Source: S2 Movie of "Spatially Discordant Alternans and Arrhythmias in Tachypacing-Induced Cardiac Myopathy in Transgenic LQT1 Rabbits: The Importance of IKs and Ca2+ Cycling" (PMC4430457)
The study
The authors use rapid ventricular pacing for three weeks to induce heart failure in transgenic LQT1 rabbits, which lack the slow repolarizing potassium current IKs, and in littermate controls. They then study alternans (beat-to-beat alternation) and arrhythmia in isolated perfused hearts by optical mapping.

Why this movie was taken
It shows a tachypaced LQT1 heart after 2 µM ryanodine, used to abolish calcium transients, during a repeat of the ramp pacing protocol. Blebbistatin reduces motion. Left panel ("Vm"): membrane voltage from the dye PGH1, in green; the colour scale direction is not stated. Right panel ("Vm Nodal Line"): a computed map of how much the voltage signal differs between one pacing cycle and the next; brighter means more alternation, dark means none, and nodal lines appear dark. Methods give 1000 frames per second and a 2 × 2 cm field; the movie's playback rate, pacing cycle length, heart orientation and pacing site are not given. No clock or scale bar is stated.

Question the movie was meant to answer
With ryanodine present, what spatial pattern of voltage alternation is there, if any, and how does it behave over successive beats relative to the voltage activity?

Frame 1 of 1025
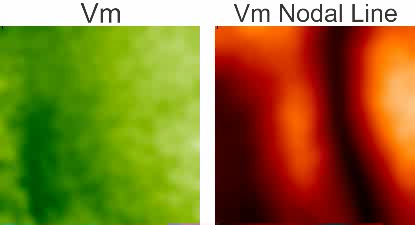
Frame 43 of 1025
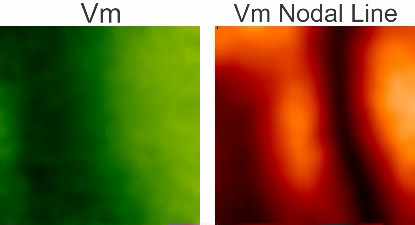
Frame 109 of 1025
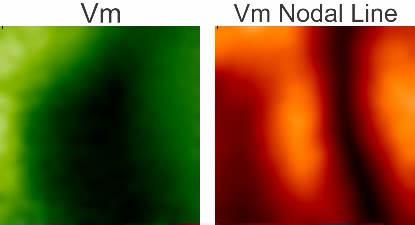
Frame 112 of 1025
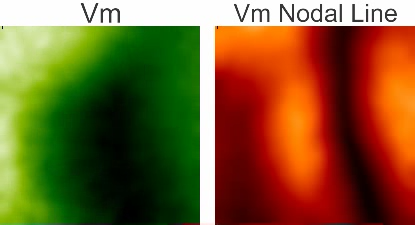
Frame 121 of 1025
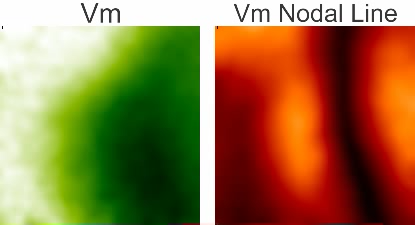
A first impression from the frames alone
Voltage alternans with opposite phase persists with ryanodine present. Seen: late-recovering muscle is far at 43-88, mid-field at 328-351, far at 571-628 and mid-field again at 874-907, with a continuous band of little alternation throughout. Peak and plateau also alternate oppositely: near cells are strongest at 136 and 676, far cells at 439 and 965. Established: discordant alternans is often attributed to calcium cycling. Inference: if ryanodine did abolish calcium transients here, membrane and conduction restitution are enough to sustain a discordant pattern in failing tissue without IKs. Calcium is not shown.

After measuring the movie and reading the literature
Opposite-phase voltage alternans survives ryanodine, as already published
In one failing rabbit heart given ryanodine, two neighbouring regions still take turns having the longer heartbeat signal, which the paper itself reports, but its own figure also shows an alternating calcium-channel signal, so calcium is not ruled out.

Two limits come first. The claim that membrane and conduction properties are enough needs proof that calcium transients were absent, and this movie has no calcium panel. And one test of the conduction reading failed: activation times along the dark band spread 10-14 ms, no tighter than along straight columns.

The observation itself stands, in one heart and 2 of 2 measurable beat pairs. The voltage colour table is linear in green, so signed durations could be measured. From beat 1 to beat 2 near muscle shortens by about 50 ms while far muscle lengthens by about 40 ms; beat 3 reverses both. Near pixels agree in sign in 100%, far pixels in 97-98%. Beats two apart are nearly identical, so drift is not responsible. This is discordant alternans.

Part of the mechanism is visible. The wave crosses near muscle more slowly after long near beats in 25 of 28 rows (20 of 28 when beat 4 must agree), and activation intervals at the band alternate long-short-long in 28 of 28 rows, which gives far muscle more rest before its long beat. The band moves toward early-activated muscle, and so does an independent plateau contour. Against this, near intervals also alternate slightly in 27 of 28 rows, the top three rows show the opposite conduction change, the duration contour hardly moves between two pairs, and the alignment test failed. I hold conduction and repolarization restitution as main organiser at about 55%.

Fig 7B shows this recording with the calcium channel in red. The red traces are not flat: at 2 of 2 sites they rise slowly and alternate in size with voltage, in opposite phase. Gain is not given, so this may be small membrane entry following voltage, crosstalk or motion. The text says transients were abolished. By the first reader's own criterion, sufficiency is not demonstrated.

A smaller detail: on beats 1 and 3 about 50 of 784 cells, at upper right, activate 40-50 ms late, and none on beats 2 and 4. This fits entry into incompletely recovered muscle (inference). The single published activation map does not show it.

The main finding is in the paper: 3 of 9 hearts kept discordant alternans, with nodal lines moving toward the pacing site, attributed to conduction. Earlier modelling gives that mechanism. S1, without ryanodine, shows more complex discordant alternans. The result is real, already reported, and carries a calcium caveat.

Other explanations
Residual calcium alternation as driver or partner (30%). For: Fig 7B calcium-channel traces after ryanodine are not flat; they rise slowly and alternate with voltage at 2 of 2 plotted sites, in opposite phase (by eye). This is the first reader's own refuter. The band's lack of alignment with the wavefront also leaves room for it. Against: gain is unstated and traces noisy, so the signal may be tiny; its slow rise fits calcium entry following voltage (inference). Direction of cause cannot be read.
The red signal is voltage-dye crosstalk or motion. For: same alternation as voltage, blebbistatin only reduces motion. Against crosstalk alone: red peaks tens of ms after voltage. Undecided.
Fixed regional differences (repolarization gradient, scar) set the band (12%). For: late second upstroke confined to upper right, 46-51 of 784 cells; poor wavefront alignment. Against: the contour moves left rather than staying fixed.
Display, saturation, drift or 2:1 capture artefact (under 3%). Against: sign holds at levels 100 and 140, beats two apart match, activity at every site follows all 4 beats, though weak and delayed upper right.
Alternating interval imposed at the source. For: near intervals long-short-long in 27 of 28 rows by 2-6 ms, about the frame spacing. Not excluded; local delay or capture latency would do the same.

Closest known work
Nearest: PMC4430457 (opened), the source; same heart, same result, same conduction-restitution reading. Left over as undiscussed: alternating calcium-channel trace, band not measurably along the wavefront, and late upper-right activation on alternate beats.
PMC3877395 (passages opened): model paper; reviews the voltage mechanism in which conduction restitution moves nodes toward the pacing site and, it concludes, lays them parallel to the wavefront. Motion is the same here; alignment was not found. No ryanodine experiment.
PMC3390356 (passages opened): cable models, monolayers and guinea pig hearts; oscillating cycle length moves nodes toward or away from the pacing site. Imposed intervals; search for ryanodine returned no passage on it.
PMC5655020 (passages opened): normal rabbit hearts, voltage and calcium discordant alternans together; no ryanodine passage returned.
PMC4395163 (passages opened): ryanodine plus thapsigargin in drug-induced long QT rabbit hearts; 2 of 10 still had torsades. Endpoint is not alternans.
PMC10209431 (ryanodine passages only): calcium- versus voltage-driven alternans in atrial cells; no such test in the passages read.

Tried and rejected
Drift or display scaling: rejected by beats two apart matching and recomputing the map. Static or repeated frames: no consecutive pair of kept frames below the 0.05 difference cut. Band along the wavefront: tested and not supported; my first reading from Fig 7B by eye was withdrawn. Earlier statement that lower rows barely alternate in conduction: revised, they do by about 3-7 ms. Measuring calcium in the movie: impossible, no panel. S1 as before/after pair: heart not stated to be the same, cycle about 160 ms, so not valid.

